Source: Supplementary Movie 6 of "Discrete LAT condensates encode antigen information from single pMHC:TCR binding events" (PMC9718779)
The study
The authors place primary mouse CD4+ T cells carrying the transgenic AND T cell receptor on glass-supported lipid bilayers that display the adhesion protein ICAM-1 and, usually, peptide-MHC. They use TIRF microscopy, which lights only the thin layer next to the glass, to follow receptor binding and the membrane adaptor protein LAT.

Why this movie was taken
It is a calibration recording. To turn fluorescence intensity into numbers of LAT molecules, the authors needed the brightness of single LAT-eGFP molecules, so they filmed a cell with low LAT-eGFP expression. Single panel, greyscale, one channel: bright signal is LAT-eGFP at or near the cell membrane facing the bilayer. Imaging was continuous with 50 ms camera exposure. No clock, scale bar or labels are visible in the frames supplied. The peptide-MHC used for this cell, if any, is not stated. Many frames in the file are repeats, so playback time may not equal real time.

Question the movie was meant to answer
How bright are individual LAT-eGFP spots, and how does their signal behave over time under continuous illumination?

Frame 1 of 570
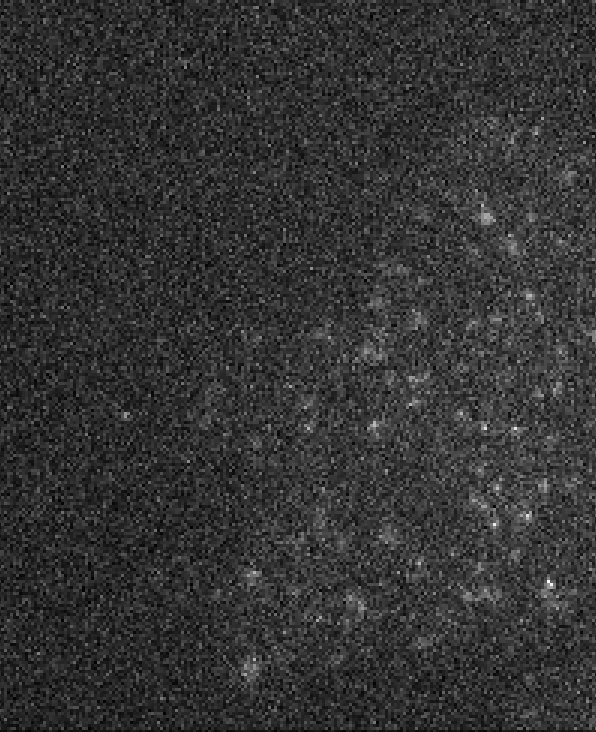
This T cell rests on a supported bilayer and carries only a sparse population of LAT-eGFP, so its adaptor appears as separate puncta rather than a continuous sheet of membrane signal. LAT is a single-pass membrane protein whose cytoplasmic tail is, from other work, phosphorylated by ZAP-70 after receptor triggering. The phosphotyrosines then recruit Grb2, SOS and PLCγ1, and multivalent cross-linking can gather LAT into condensates. ICAM-1 on the bilayer normally holds the T cell close through LFA-1, bringing its LAT within reach of the TIRF field.

The cell's contact probably occupies the side rich in puncta and a faint haze, extending beyond the field; the opposite side is nearly empty, as expected for bare bilayer. Some puncta are compact and near the size of a point source, so they could be single LAT-eGFP molecules or a few held together. Broader, dimmer patches could be molecules diffusing during the 50 ms exposure, LAT on vesicles just beneath the membrane, or several neighbours blurred together.

One frame cannot count molecules or show whether LAT is signalling. Continuous illumination provides the test: a single eGFP should go dark in one step, whereas a cluster should lose its signal in several.

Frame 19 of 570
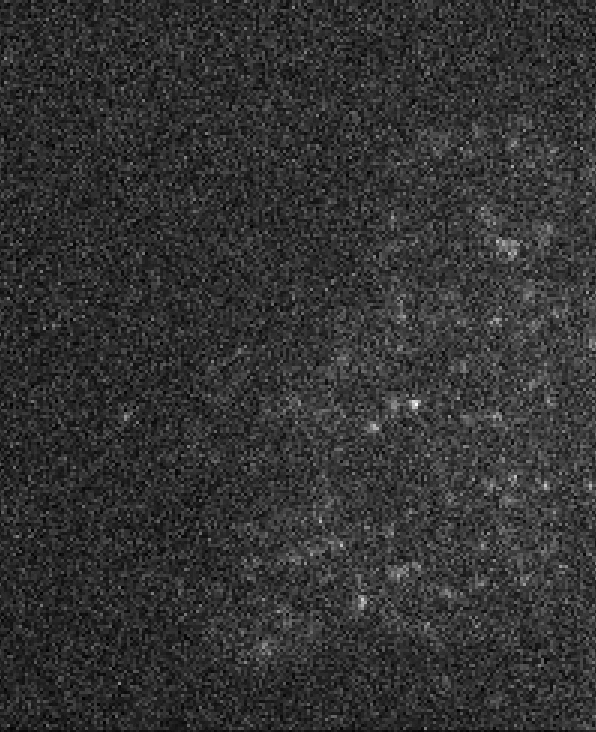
LAT-eGFP now looks like a mixed population, most of it mobile and a few molecules held in place. Most of the compact puncta seen earlier, including a bright group deep in the contact, are gone from their positions, while others have appeared elsewhere. A faint haze still marks the contact, so the cell has kept its adhesion and much of its LAT. Lateral diffusion probably explains most of the reshuffling, though single eGFPs bleaching or blinking would also empty sites; with these two frames alone I cannot link old puncta to new.

One punctum in the middle of the contact stays put, and its neighbour shines brighter at a site that was only faintly lit. That LAT may be slowed by binding partners or the cortex, or be on a docked vesicle; the brightening could be a second molecule arriving or less motion blur, so it does not demonstrate clustering. A lone spot well outside the main contact also persists, perhaps debris on the glass, and should be excluded from calibration.

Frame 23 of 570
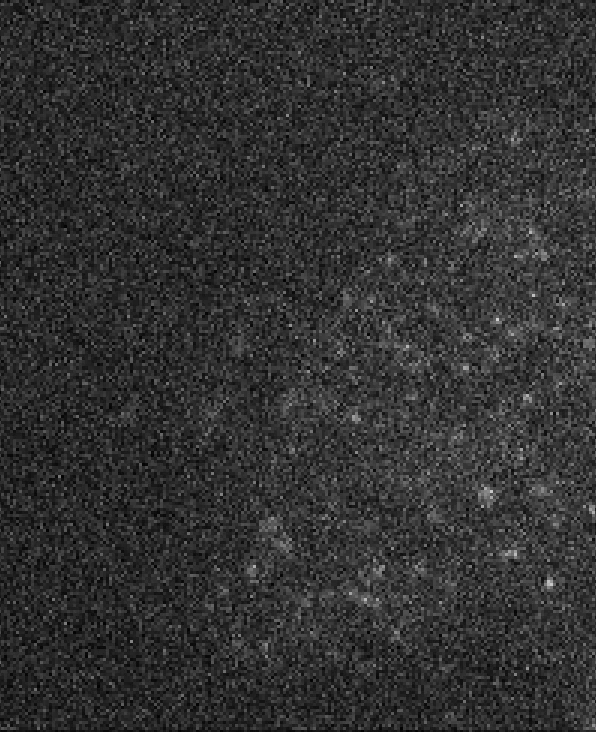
LAT-eGFP has redistributed again across a contact that itself holds steady: the haze still covers the same region, so the cell remains attached while its adaptor molecules turn over within it. The bright punctum at mid-contact has gone without any visible dimmer stage, and its steadier neighbour has left its site too. A weaker spot now lies close to that neighbour's old site and could be the same LAT after a short step, or another molecule.

New puncta have appeared deeper in the contact and near its lower edge, so arrival accompanies loss. This favours lateral diffusion, with LAT becoming distinct when it slows, although vesicles entering the TIRF layer or eGFP recovering from a dark state would look similar. The mid-contact loss fits single-step bleaching, but escape explains it equally well.

My earlier "held in place" now means at most a brief pause, and the lone outlying spot has faded to a faint smear, which weakens the debris reading.

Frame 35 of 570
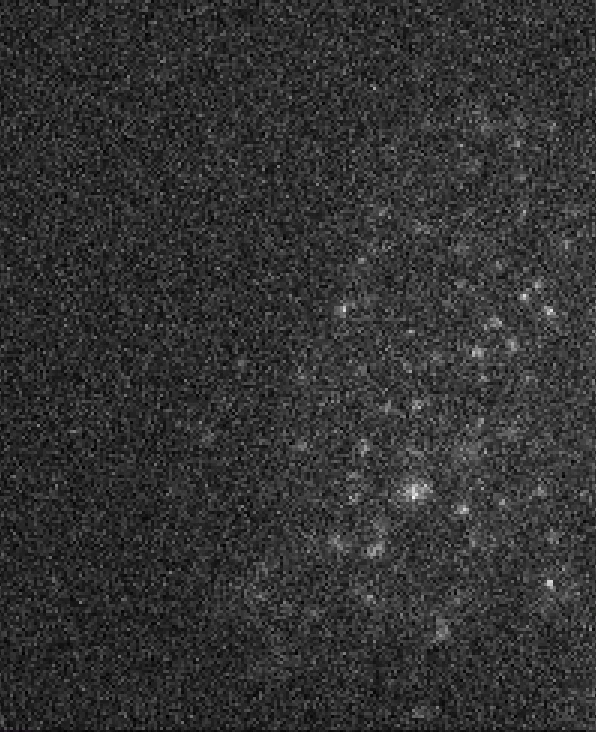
LAT-eGFP now shows two behaviours: most puncta still change sites between exposures, but two hold theirs. Near mid-contact, a broad LAT-eGFP focus appears and stays almost in place, becoming more compact and outshining every neighbour. Its size and brightness suggest several LAT molecules together, probably on a vesicle settling into the TIRF layer or in a small cluster, so it is a poor single-molecule standard. It may be the broad spot seen earlier deeper in the contact, but the gap is too large to link them.

The compact punctum near the lower edge persists at one site, so my "at most a brief pause" was too strong. It could be immobilised LAT or a glass-bound particle; a one-step loss would favour a single eGFP.

The LAT haze falls by about a quarter at the lower outer margin while the middle of the contact hardly changes. Even bleaching across the contact would not be so local, so the cell is probably loosening or withdrawing its membrane there.

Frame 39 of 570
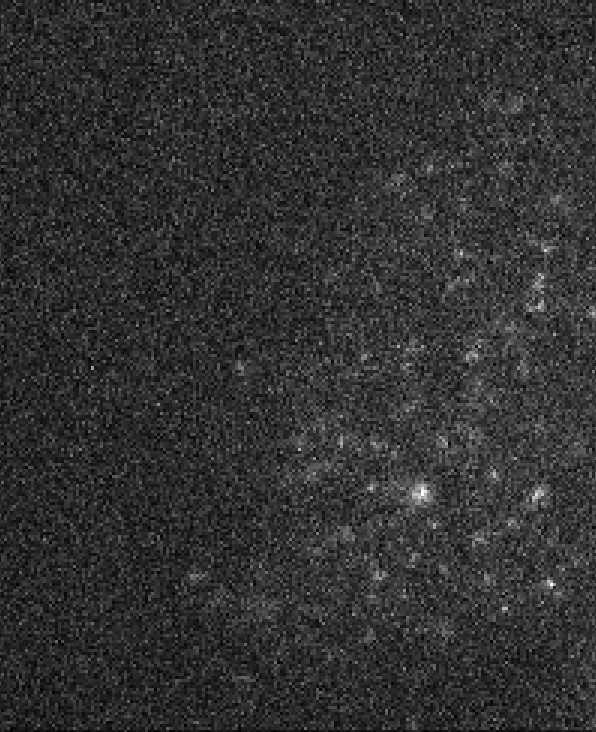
LAT-eGFP keeps its two mobility classes, and the slow class has a possible new member. The bright mid-contact focus outlasts nearly all its neighbours, shifting only slightly while becoming rounder and more compact. Diffuse single molecules would not stay together this way, so its LAT probably shares a vesicle near the membrane or a small cluster. It shows no clear loss step yet.

Deeper in the contact at about the same level, an elongated LAT-eGFP spot brightens where there was only a faint one. Another molecule or vesicle arriving, or slower motion during the exposure, would explain this; gathering by signalling is not shown.

Most of the puncta in the upper deep contact have dispersed, and the bright one at the outer margin has gone, through movement or bleaching. The lower-edge punctum holds its site without obvious dimming. Faint LAT patches at the lower outer margin show that some membrane there remains close to the bilayer, so any withdrawal is still partial.

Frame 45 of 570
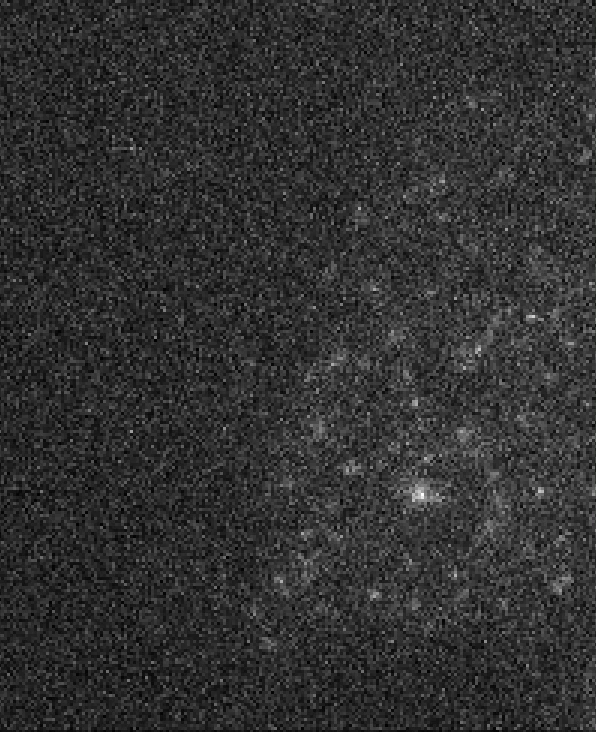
LAT-eGFP at mid-contact stays together while nearly all the LAT around it changes sites in a single image step. The focus holds its position but is less compact and slightly dimmer at its peak, with faint signal extending on the deeper side. Another LAT molecule passing alongside, or a vesicle shifting or elongating near the membrane, could produce this. The one-sided spread is not enough to show vesicle fusion, and the small drop is not a clear bleaching step.

The elongated spot deeper in the contact is replaced by a small, weaker punctum close by. Bleaching of part of a group would fit, but so would one LAT leaving and another arriving. The compact lower-edge punctum gives way to a broader, dimmer patch just beside its site, so a fixed glass-bound particle now seems less likely and LAT pausing before moving on more likely.

Faint streaks deeper in the contact probably include LAT moving during the exposure. A few puncta at the lower outer margin show LAT still in the TIRF layer there, although the haze around them stays weaker than at the start.

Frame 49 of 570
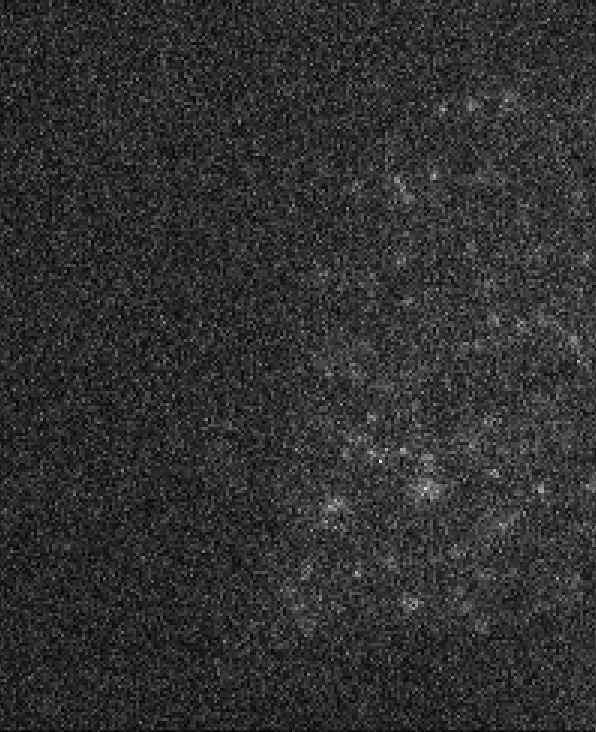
The mid-contact group of LAT-eGFP is loosening or losing signal: its focus is clearly dimmer at the peak and more diffuse, though still centred almost where it was, slightly deeper in the contact. Bleaching of some eGFPs would lower the peak but would not by itself broaden it, so LAT is probably also moving within or out of the group, or its vesicle is shifting relative to the membrane. Fusion could spread LAT into the membrane too, but that needs a spreading ring or falling density over successive exposures. A faint patch just above the focus could be LAT that left it or an unrelated neighbour.

Deeper at the same level, the small LAT punctum holds its site at similar brightness, making it a better candidate for single-step bleaching than the focus.

Elsewhere LAT keeps exchanging sites: a broad patch appears toward the outer margin, and small puncta appear between there and the focus. The contact haze persists, so the cell remains attached.

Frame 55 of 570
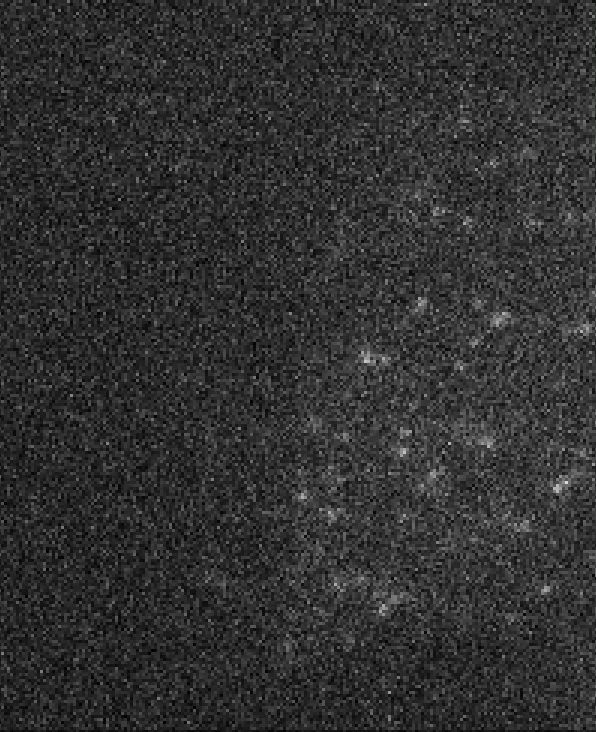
The mid-contact LAT-eGFP group has lost most of its concentrated signal, leaving a weak, irregular patch near the same place. This continues the decline of the last few images, so the signal fell in stages, as expected if several LAT molecules shared the site. Sequential bleaching, LAT dispersing, or a vesicle moving up out of the TIRF layer could each explain it. Puncta now lie on either side of the patch, but similar ones appear across the contact, so I cannot say they came from the group, and no spreading ring supports fusion.

Deeper at that level, the small punctum is replaced by a brighter, elongated LAT signal slightly deeper still. That weakens my earlier choice of it as a single-step bleaching candidate: it may have moved and been joined by another LAT, or been replaced.

Bright puncta appear in the middle-to-upper contact while the uppermost ones vanish, so a fluorescent mobile pool still remains within the persisting contact.

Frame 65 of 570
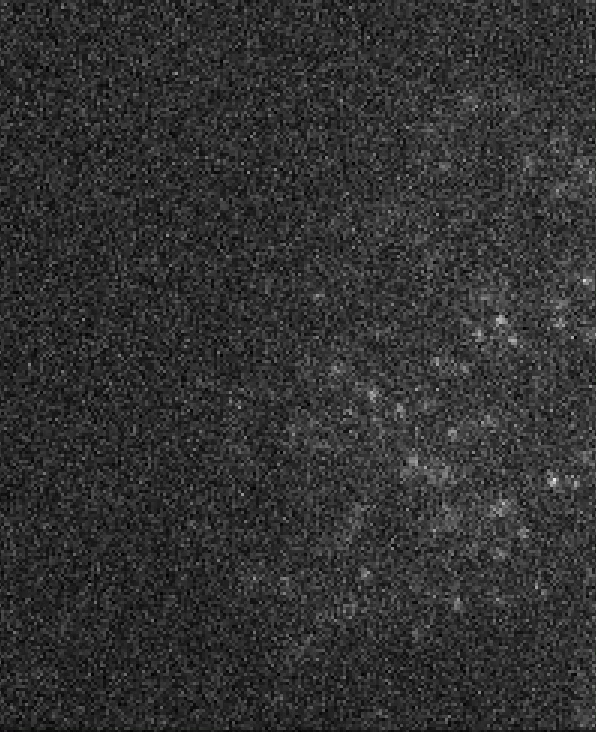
LAT-eGFP keeps a slow fraction at two sites while most of the population goes on exchanging positions. Deep in the contact, the elongated signal becomes a compact punctum about twice as bright at its peak, yet its total signal is nearly unchanged. The same LAT blurring less, because it moved less during the exposure, explains that without a second molecule, and it is not a bleaching step. In the middle-to-upper contact, another LAT punctum stays at its site throughout while its neighbours change, so it is now a better candidate to watch for a one-step loss.

At mid-contact, a weak, broad LAT patch persists with shifting bright points, so the earlier decline has slowed. A remnant of the group, or passing molecules, would both fit.

Toward the lower outer margin, puncta give way to faint, streaky LAT signal, and the edge of the haze starts to move inward while the centre of the contact keeps its level. The cell is probably drawing that margin back or lifting it out of the TIRF layer; bleaching alone would have dimmed the centre too.

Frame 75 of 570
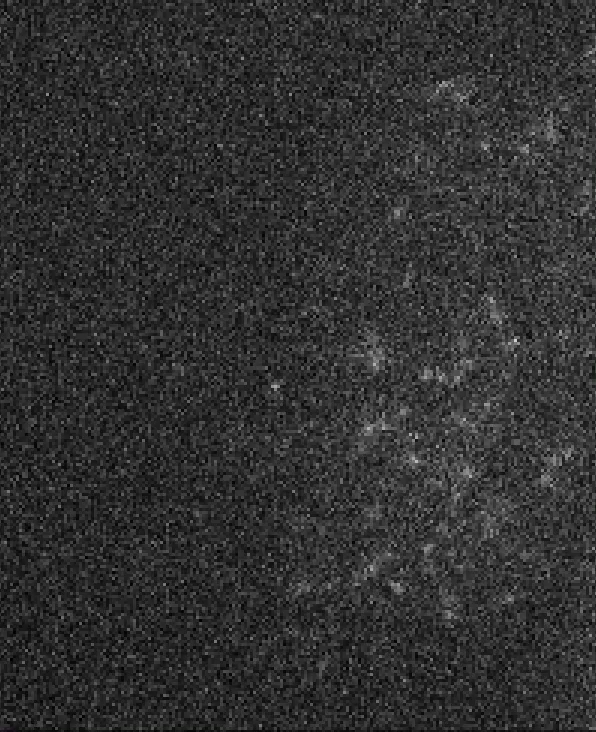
LAT-eGFP leaves the lower outer contact as the cell draws that margin back. The edge of the haze moves clearly inward there and its signal falls by about a third, while the centre stays almost level, so uneven withdrawal or lifting of the membrane explains it better than bleaching.

LAT's slow fraction also partly lets go. The deep punctum keeps its site and brightness while its fainter neighbour disappears, then gives way to weak, elongated patches slightly toward the outer margin. A lone eGFP bleaching would go dark in one step, but the leftover signal means LAT released from a pause, a vesicle shifting, partial bleaching of a group or newcomers remain possible. In the middle-to-upper contact, one compact LAT punctum still holds its site while brighter neighbours become streaks, so it remains worth watching for a one-step loss.

Elongated puncta are unusually common in the latest image, probably because more LAT is moving during that exposure; overlapping molecules would look similar. A new patch in the uppermost contact shows that fluorescent LAT remains available.

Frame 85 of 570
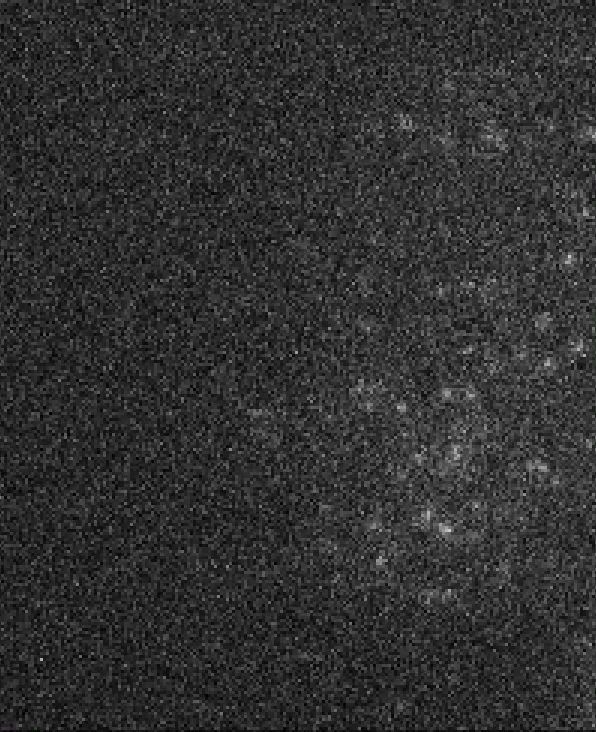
LAT-eGFP is again seen mostly as compact puncta, so the shift toward streaks in my last note was a fluctuation in how far molecules moved during each exposure, not a lasting gain in mobility. LAT still exchanges sites across the contact, and a bright pair appears in the lower contact. That pair could be two slowed molecules; its closeness alone does not show clustering.

The lower outer margin keeps moving inward, so puncta seen there briefly are largely gone. The upper outer margin lies further out than at the start, so the contact is changing shape rather than simply fading.

The site-holding LAT punctum in the middle-to-upper contact drops to about half its brightness and is lost in the next image. That dimmer stage makes it a weaker example of one eGFP bleaching than an abrupt loss would be; more movement, a second molecule or axial displacement could produce it. One broad LAT patch in the lower-middle contact stays near its site while changing shape, and the deep punctum brightens again within a short step of its old site. Both are probably slowed LAT or vesicle-borne groups.

A spot just beyond the outer margin lasts one image and gives way to faint signal, which argues against fixed debris.

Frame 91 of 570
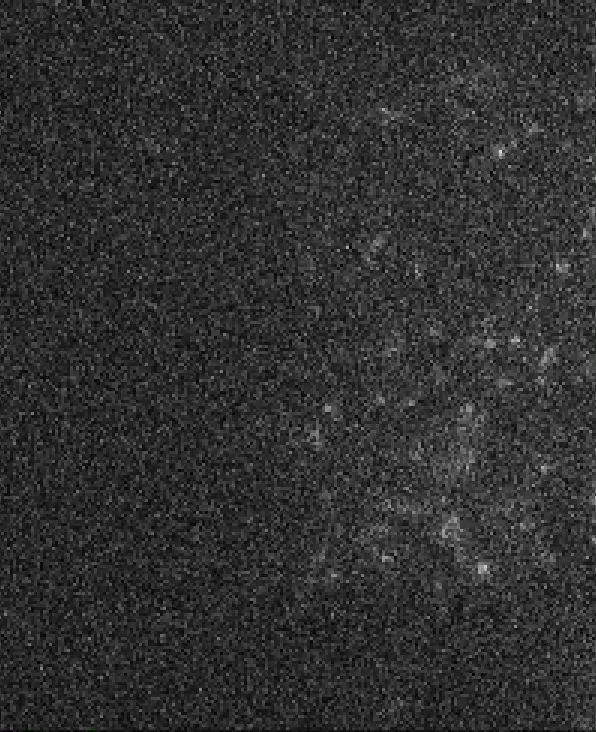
The pair of LAT-eGFP puncta in the lower contact has come apart within one image step. A broad, dimmer patch lies by the brighter one's old site, with a faint trail toward a new compact punctum slightly deeper and lower. One LAT may have moved away while the other blurred during the exposure, but an unrelated arrival fits equally well. Either way, the pair's closeness was brief, so a stable cluster is less likely.

Just above, the patch of LAT near mid-contact stretches into a diffuse column, probably several moving molecules overlapping, or LAT on membrane or vesicles just inside the TIRF layer. Deep in the contact, the lingering punctum stays at essentially the same site and brightness, which favours tethering over slow drift.

In the middle-to-upper contact, LAT-eGFP shines again at the site that had just gone dark. Permanent bleaching of its only eGFP cannot explain that, so the molecule blinked or moved and returned, or another LAT stopped at the same place.

A bright LAT punctum appears in the upper contact, so bleaching has not exhausted the fluorescent pool. The outlying signal has faded while puncta appear closer to the contact, leaving my thin-margin idea unsupported.

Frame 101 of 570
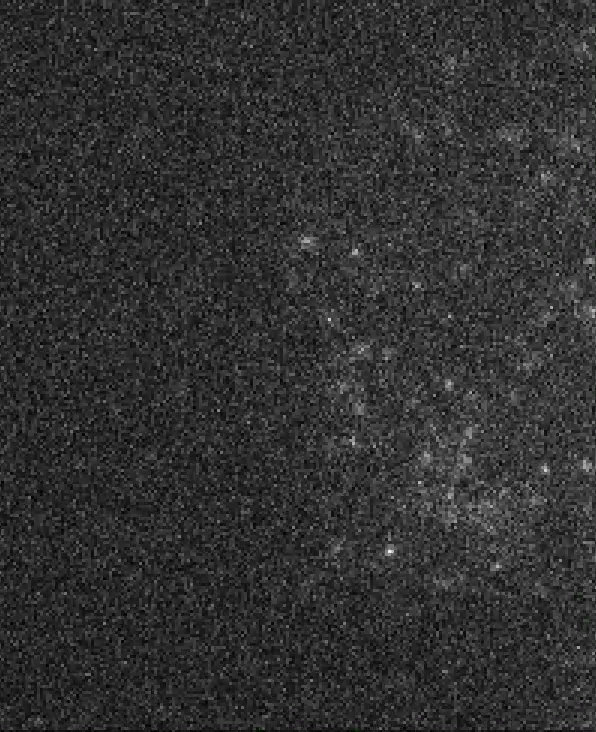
LAT-eGFP still mixes a mobile majority with a few slow molecules, and the slow ones are easier to pick out. Deep in the lower contact, a faint LAT punctum keeps its site throughout and sharpens. Nearer the lower outer margin, another stays within a short step of its site and becomes much brighter. LAT slowing within the exposure, a second molecule arriving or a vesicle coming closer to the glass could each raise the signal; bleaching cannot. Neither shows a loss step yet.

The diffuse mid-contact column first rounds up, then separates into several small puncta, which favours overlapping LAT molecules over one compact cluster. Just below, the broad patch persists and then spreads deeper into the contact, as dispersing or newly arriving LAT would.

The bright LAT puncta in the upper and lower contact vanish in one image step, by movement or bleaching. New ones appear along the upper outer margin, which the cell has extended outward, while the lower outer region has by now lost most of its LAT haze. The contact is therefore moving across the bilayer or changing shape.

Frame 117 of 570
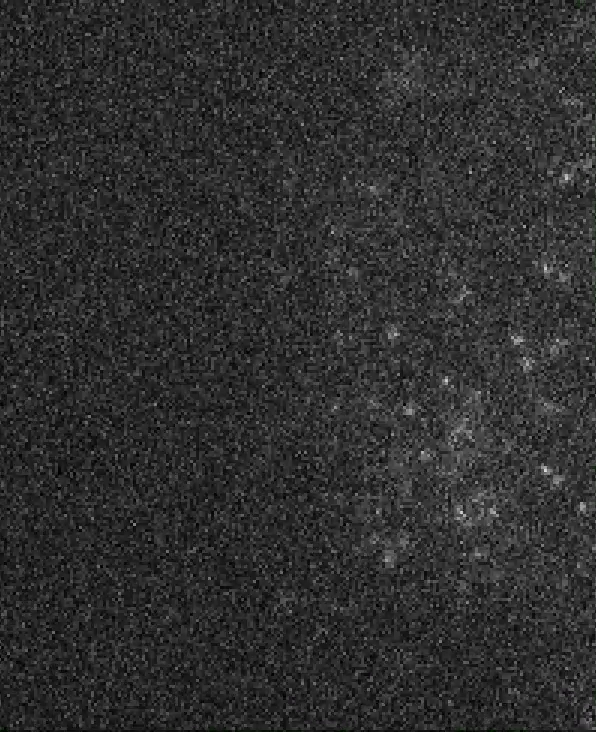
Of the two slow LAT-eGFP puncta I was watching, one stays anchored and the other fades. Deep in the lower contact, LAT stays at essentially one site in every image while nearly everything around it reshuffles. It blurs briefly, then sharpens again with a close neighbour beside it. Such persistence is unlikely for freely diffusing LAT, so this molecule or small group is probably tethered, on a docked vesicle or stuck to the glass. With no lasting loss step, its molecule number is still unknown.

Near the lower outer margin, the bright LAT punctum dims over successive images to weak patches close by. Departure, partial bleaching of a group or a vesicle receding could explain that, so it is a poor single-molecule standard.

In the middle-to-upper contact, LAT again occupies the site that went dark and lit up earlier, and holds it in every image of this interval. Repeated use of one place favours a local trap or one tethered, blinking molecule over chance.

Diffuse LAT signal keeps returning in the lower-middle contact, perhaps because membrane sits closer there or LAT vesicles lie beneath it.

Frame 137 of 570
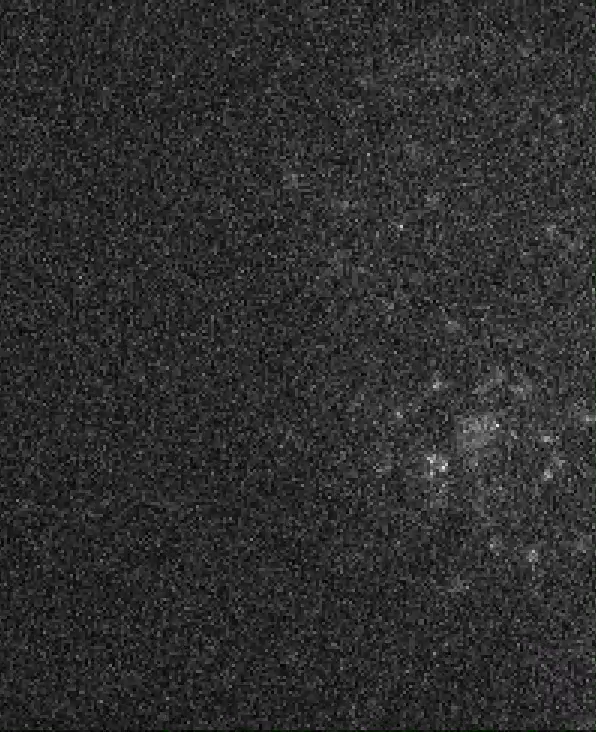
LAT-eGFP is becoming concentrated at a few slow sites in the lower-middle contact while the mobile pool around them keeps exchanging. The recurring diffuse patch now stays in one place, ending as a broad, low-contrast area much larger than a punctum, and stands out more as the surrounding haze falls. This favours LAT on closely apposed membrane or in a compartment just inside the TIRF layer over chance overlap of passing molecules.

Just toward the outer margin, another LAT focus brightens, elongates and then broadens into several bright points near the same site. Several LAT molecules probably share a vesicle or small cluster there; bleaching cannot cause the rise, and signalling is not shown.

The anchored LAT deep in the lower contact keeps its site, nearly doubles in brightness for one image, then returns to its previous level. A second molecule of similar brightness joining and then leaving or bleaching fits best; axial vesicle movement is also possible. The level left behind is therefore a candidate for one eGFP.

The middle-to-upper site holds its LAT at first, then goes dark within one image step. Meanwhile the lower outer margin has withdrawn further.

